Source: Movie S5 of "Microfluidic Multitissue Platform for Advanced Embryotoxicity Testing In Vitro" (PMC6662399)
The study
The authors build a microfluidic chip in which embryoid bodies (3D aggregates of differentiating mouse embryonic stem cells, line ES-D3) can be grown alone or in the same fluidic network as human liver microtissues, to test compounds for embryotoxicity. Embryoid bodies form in hanging drops; on day 5 the chip is flipped so that they can attach to a gelatin-coated surface and spread. The assay is read by looking for contracting areas in the outgrowth, usually on day 10.

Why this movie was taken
It is part of the functional readout of embryoid-body differentiation. It shows one spread embryoid body in mono-culture (no liver microtissues); no drug treatment is stated, and the exact day is not given. Bright-field, 10x objective, no fluorescent marker; grey levels show only transmitted light. Single panel, recorded continuously for about 30 s at 24 fps; clock at top left in seconds. Some frames in the file are repeats. The red boxes numbered 1-4 are regions the authors chose for measuring grey value over time. Scale bar 200 µm.

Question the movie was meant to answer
Does the tissue move within each numbered region, and if so, with what timing, strength and extent?

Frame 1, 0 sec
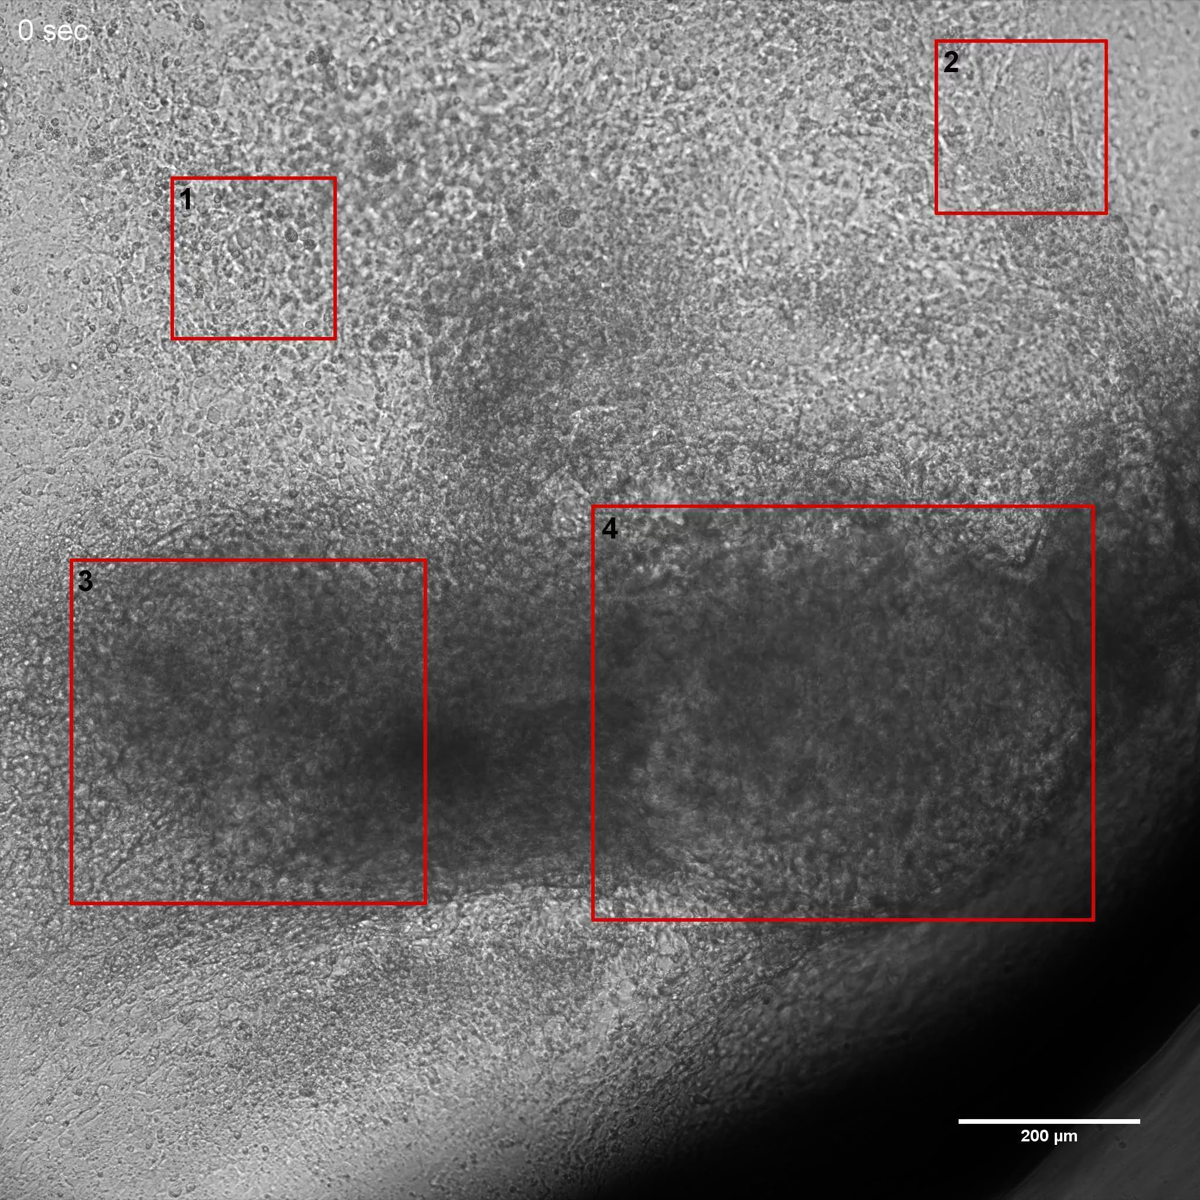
This embryoid body has attached and spread into a thick, multilayered mass surrounded by thinner outgrowth. In other work, aggregates of mouse embryonic stem cells form derivatives of all three germ layers, and some mesodermal cells become cardiomyocytes. These immature heart cells often fire spontaneously: membrane currents and calcium cycling within the cell bring them to threshold, calcium enters and is released from the sarcoplasmic reticulum, and troponin lets myosin pull on actin. Gap junctions carry the excitation between neighbours, so a connected patch can beat together and drag non-contractile cells with it. A beating patch therefore shows that differentiation has produced working cardiac muscle, the step an embryotoxic compound could block.

Here the tissue transmits least light where it is probably thickest: two broad mounds in regions 3 and 4, the latter roughly 550 µm across, joined by a dense bridge. Region 1 lies in thinner, granular outgrowth, and region 2 covers sparser outgrowth with elongated contours. The bridge could couple the mounds electrically or merely mechanically; structure alone cannot tell. Nor can one unlabelled frame identify cardiomyocytes or show whether any region is contracted or relaxed. The coming frames test whether the regions move, and whether they share a rhythm.

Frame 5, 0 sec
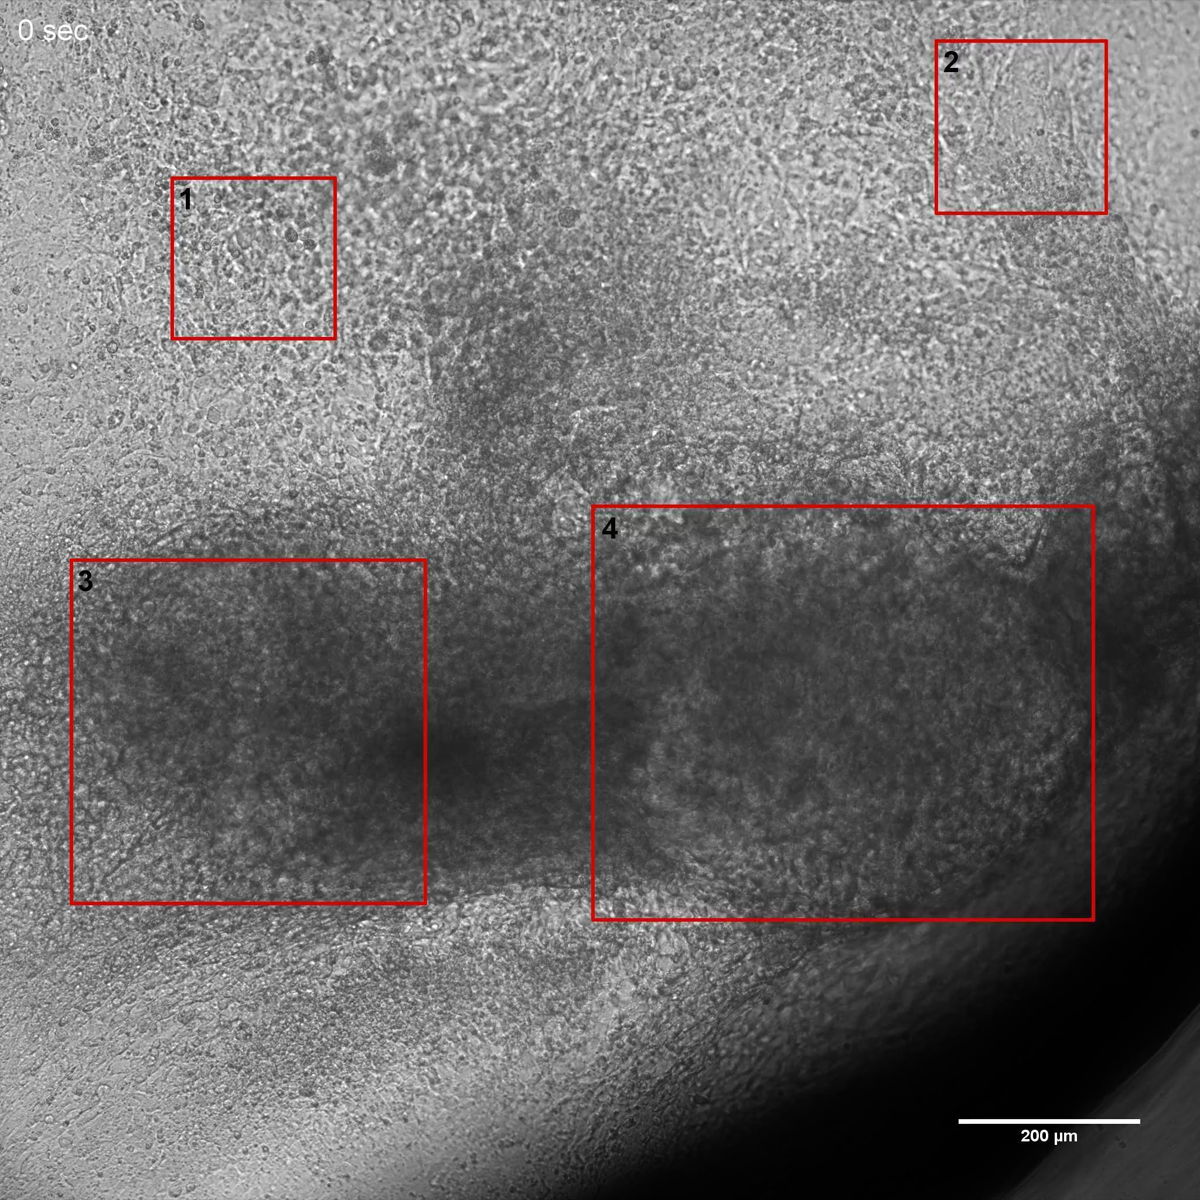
Two parts of the embryoid body already move as muscle would. In region 2, cells in the lower part of the box jump by 2 to 3 µm and recoil most of the way within about 0.16 s. That is far too fast for migration, since crawling cells typically move only micrometres per minute, and it fits a calcium-triggered twitch of cardiomyocytes. The patch is thin and sparse, so visible beating does not require a thick mound.

In region 3, the lower part of the mound shifts about 1 µm further toward the interior and then starts back. This could be the crest of a contraction that began before the recording, with troponin still letting myosin hold its grip on actin. A release in the next frames would show it.

The muscle in region 4 is nearly still: its upper notch eases outward by less than 1 µm, which may be the last of a relaxation. Region 1 does not move. Because neighbouring areas stay in place while region 2 jumps and returns, a jolt to the chip cannot explain the motion.

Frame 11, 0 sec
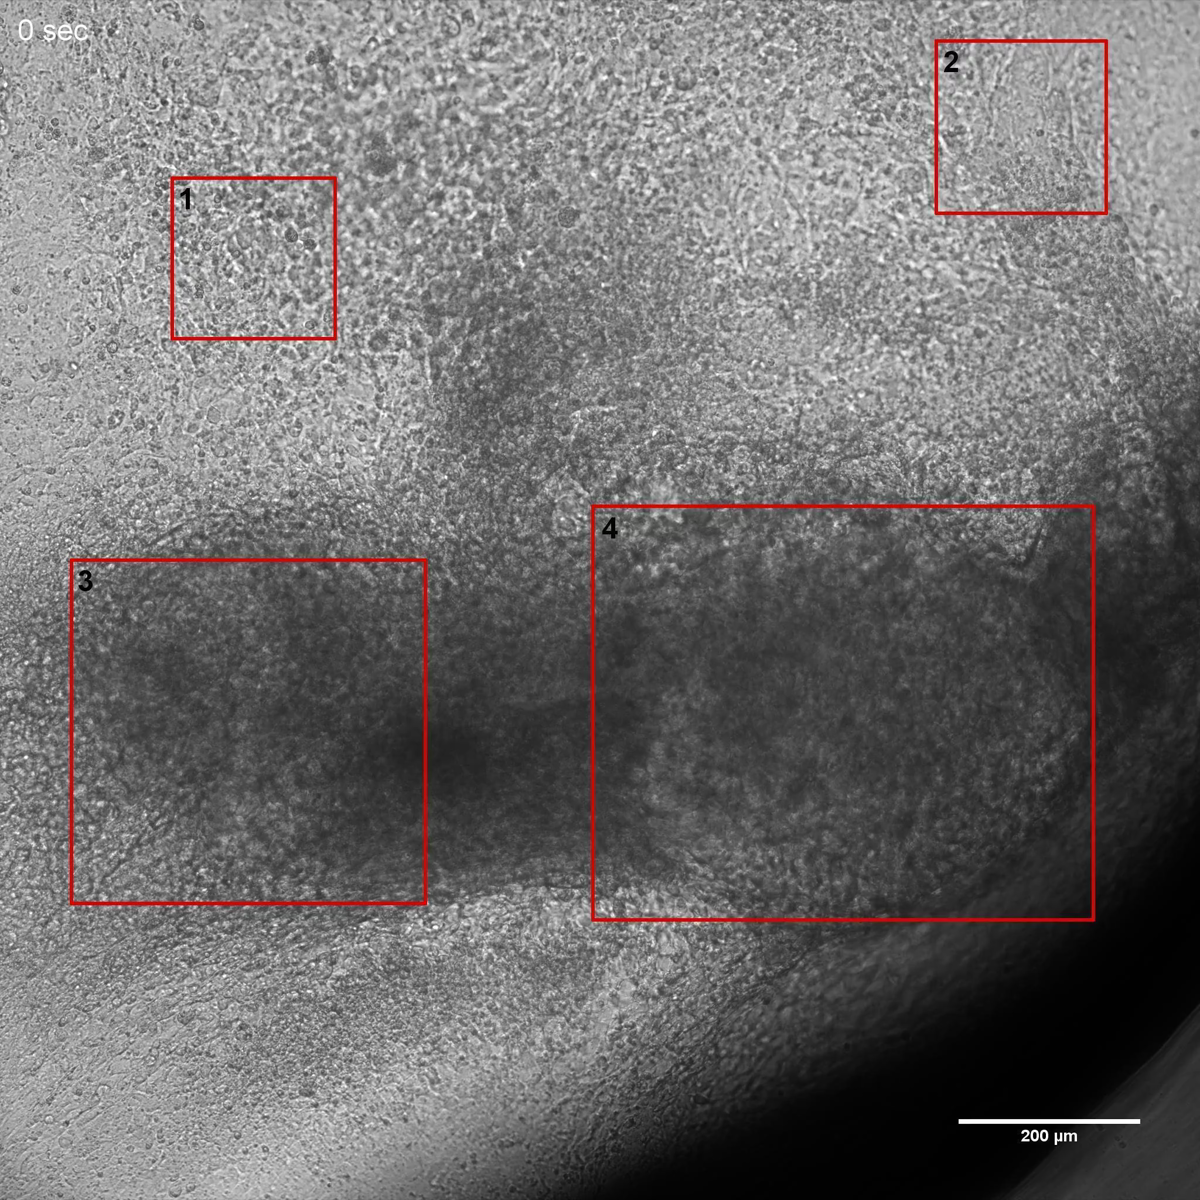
The muscle in region 3 is now relaxing, so the inward shift seen before was the crest of a contraction. The lower part of the mound moves roughly 3 to 4 µm away from the interior within about 0.2 s, while the tissue above, beside and below it settles outward too. Release in several directions at once points to tension that had been generated inside the mound, since a sliding culture would move everything one way. The outgrowth just beneath the box moves with it by less than 1 µm, either as passive tissue or as part of the same muscle.

Calcium is probably being pumped back into the sarcoplasmic reticulum and extruded, so that troponin again blocks the myosin-actin interaction and stretched matrix pulls the tissue back. Region 2 also loses the last micrometre of its twitch, so the two patches relax at nearly the same time although they lie at opposite ends of the embryoid body.

Region 4 stays within a fraction of a micrometre of its place, and region 1 is still. At least two patches of the outgrowth have thus made working muscle, but one twitch each cannot show rhythm or whether a shared signal set them off.

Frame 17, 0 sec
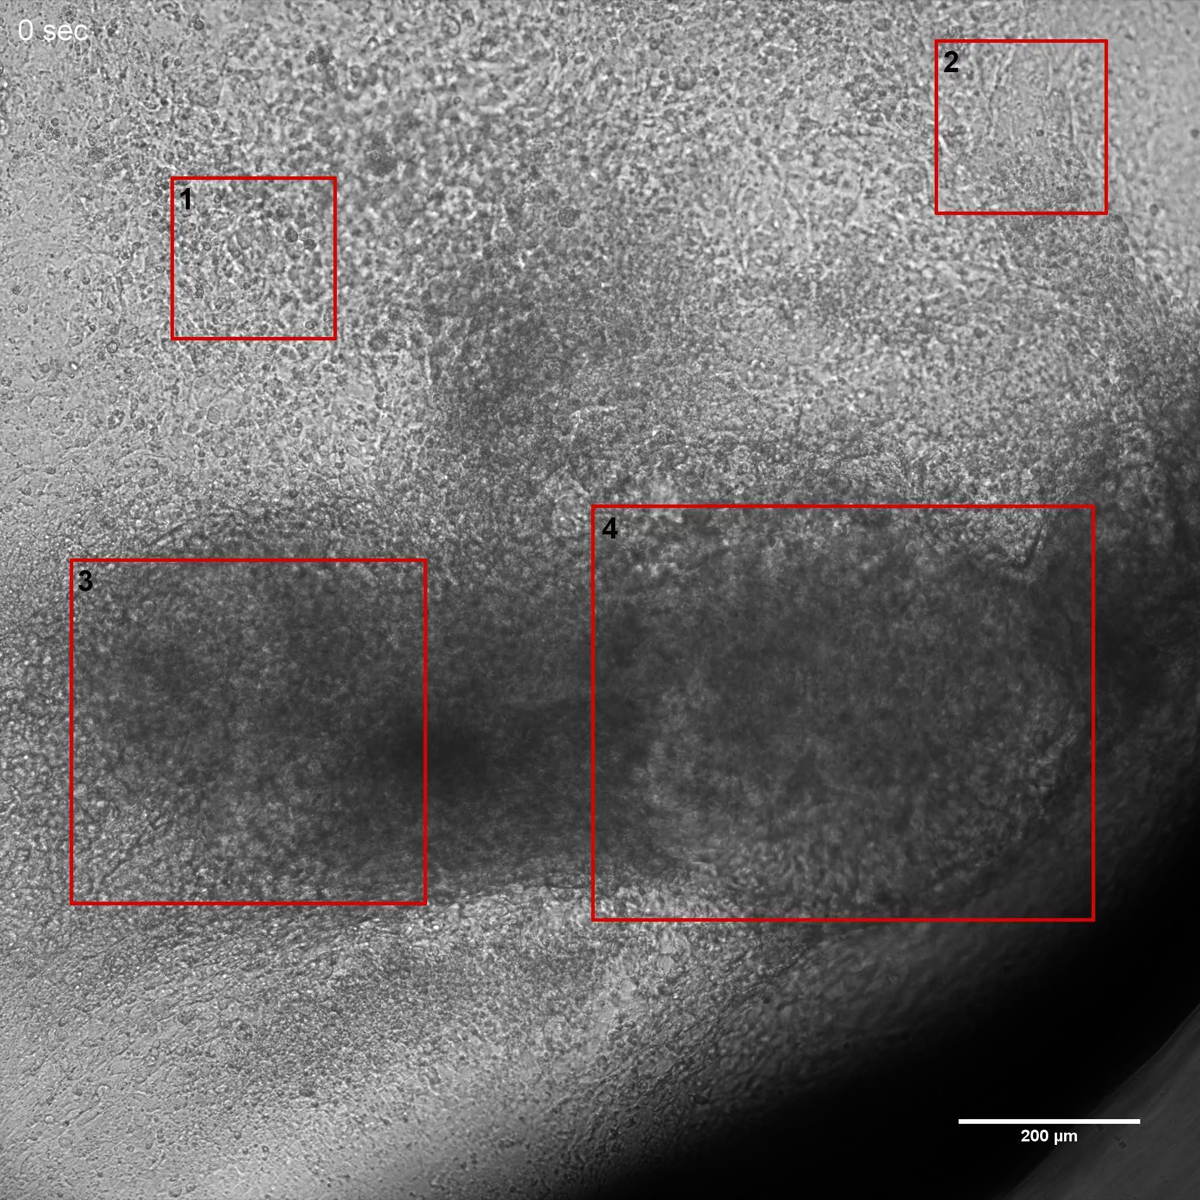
The thick tissue in region 4 begins a contraction. After staying almost still for most of this interval, its granular texture changes abruptly at the end, most clearly in the lower half and toward the border away from the bridge, where it is rearranged and partly smoothed. The outgrowth just below is pulled about 1 µm toward the mound, while the outgrowth above the mound has not moved at all. Excitation therefore seems to start in the lower part of the mound and has not yet drawn on the upper margin.

So sudden a change over several hundred micrometres would fit cardiomyocytes shortening nearly together, with gap junctions spreading the excitation and passive neighbours being dragged along. The displacement at the upper notch is still only 1 to 2 µm, and some tissue may also be moving through the focal plane.

Regions 1, 2 and 3 hold still. The twitches of regions 2 and 3 ended about four tenths of a second earlier, so the muscle of region 4 does not contract in step with them. Recoil in region 4 has not yet been seen, and a return of the texture would complete the case for a beat.

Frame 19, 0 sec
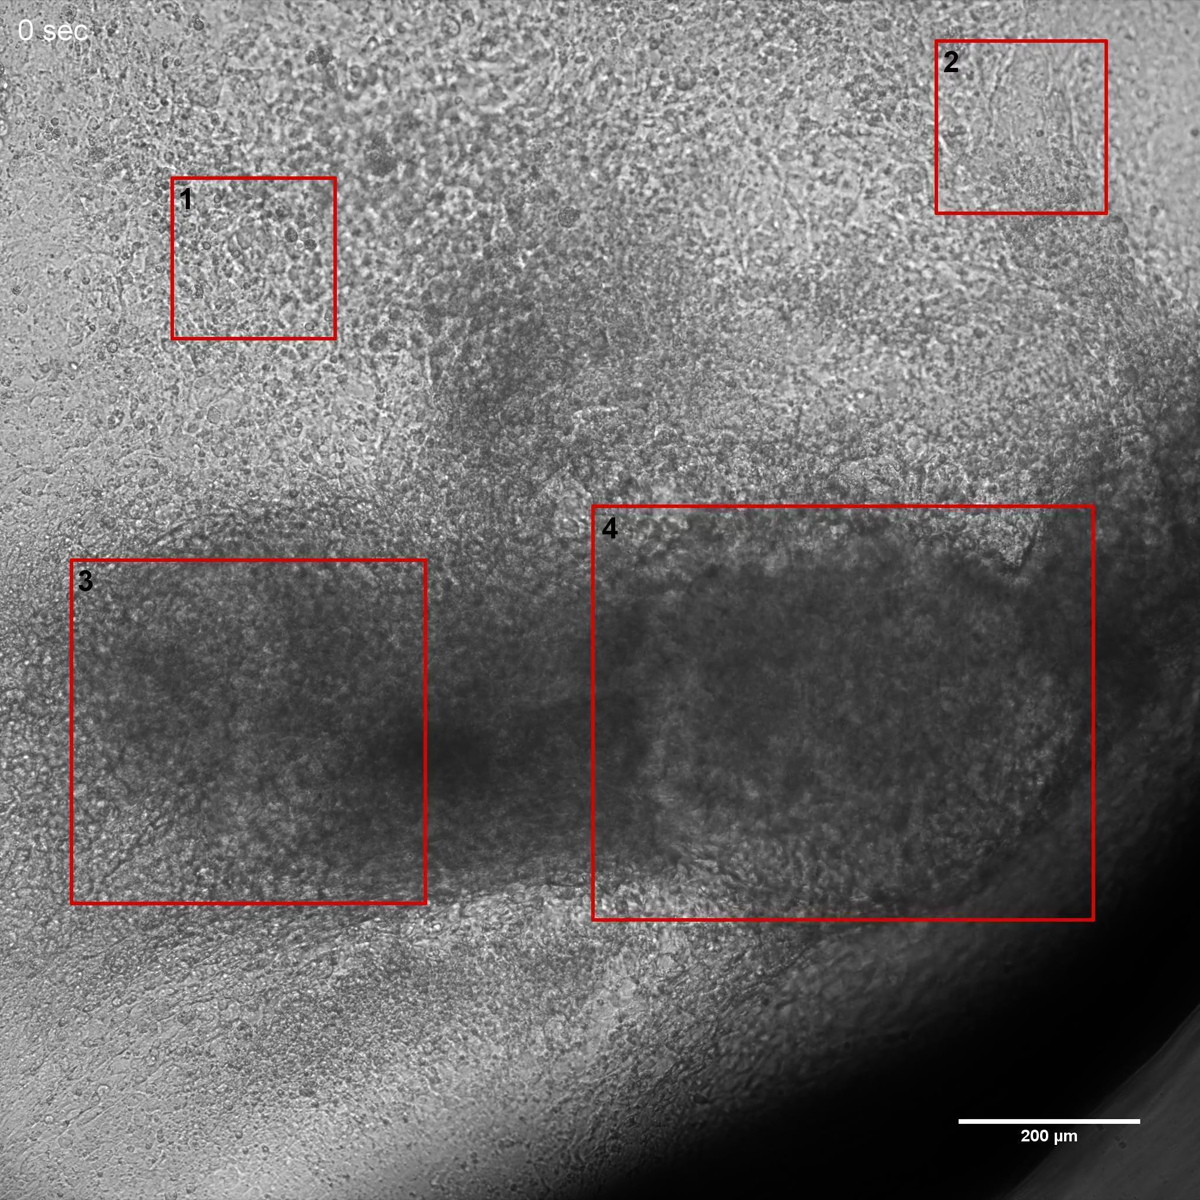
The muscle in region 4 is now shortening strongly, confirming that a contraction had begun. The mound's borders are drawn inward from several sides: the upper margin and the border away from the bridge each move about 10 µm toward the interior, the notch about 8 µm, and the lower outgrowth is pulled up. Convergence of this kind points to force generated inside the mound, since a sliding culture would move everything in one direction. The upper margin, which lagged the lower half a moment ago, has caught up within about 0.08 s, so shortening crosses the mound very quickly, as spread through gap junctions would predict. The texture is rearranged too, so some tissue is probably moving through the focal plane.

Many cardiomyocytes are probably cycling myosin on actin at once, with adhesions and matrix passing the tension on. The outgrowth above the mound is dragged about 3 µm toward it. The side of region 3 nearest the bridge is likewise drawn about 2 µm toward region 4, at the same instant and in one direction only, which fits a passive pull through the bridge better than a contraction of its own. Region 2 is tugged by less than 1 µm, and region 1 stays still.

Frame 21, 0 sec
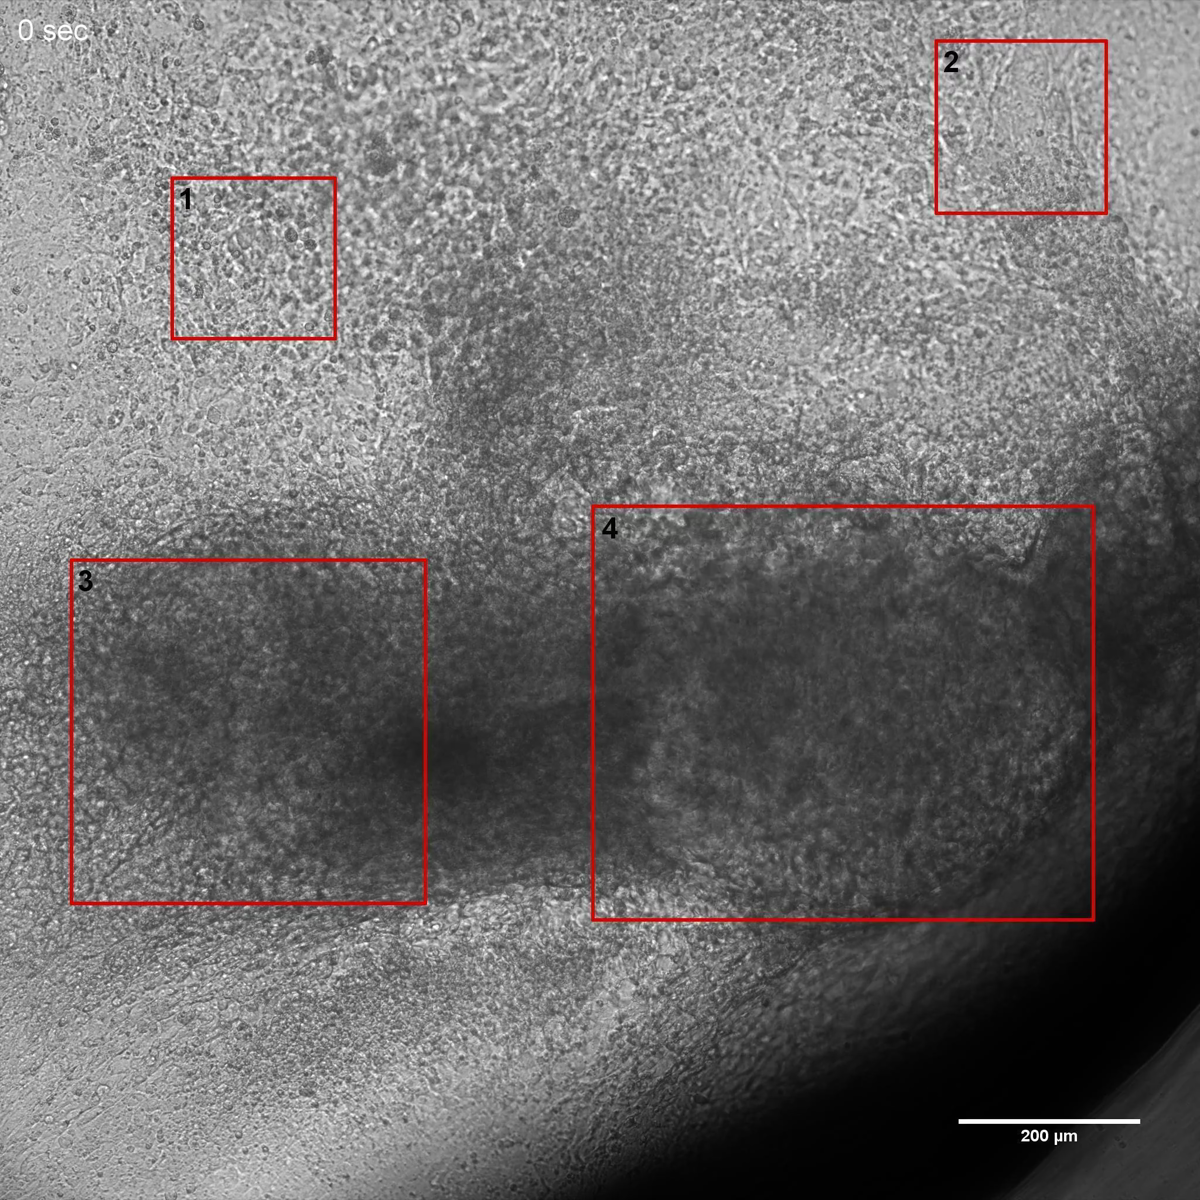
The muscle in region 4 is now relaxing. The mound widens again: its two sides move outward, the notch in its upper margin backs away from the interior by about 5 µm, and the outgrowth below it settles away from the centre. Tissue pulled in from several directions is thus released in several directions, which a drifting culture or a focus change alone would not explain. A few micrometres of inward displacement remain in places, so the return is not complete.

Calcium is probably being pumped back into the sarcoplasmic reticulum and extruded by sodium-calcium exchange, so troponin again blocks the myosin-actin interaction. Stretched matrix, adhesions and passive neighbours then pull the tissue back. Contraction and recoil within a few tenths of a second fit one cardiomyocyte twitch, though rhythm needs a second beat.

The bridge side of region 3 eases back together with region 4, as a passively tugged tissue should. The bridge therefore transmits tension; whether it also carries excitation is a separate question. Regions 1 and 2 show no twitch of their own here.

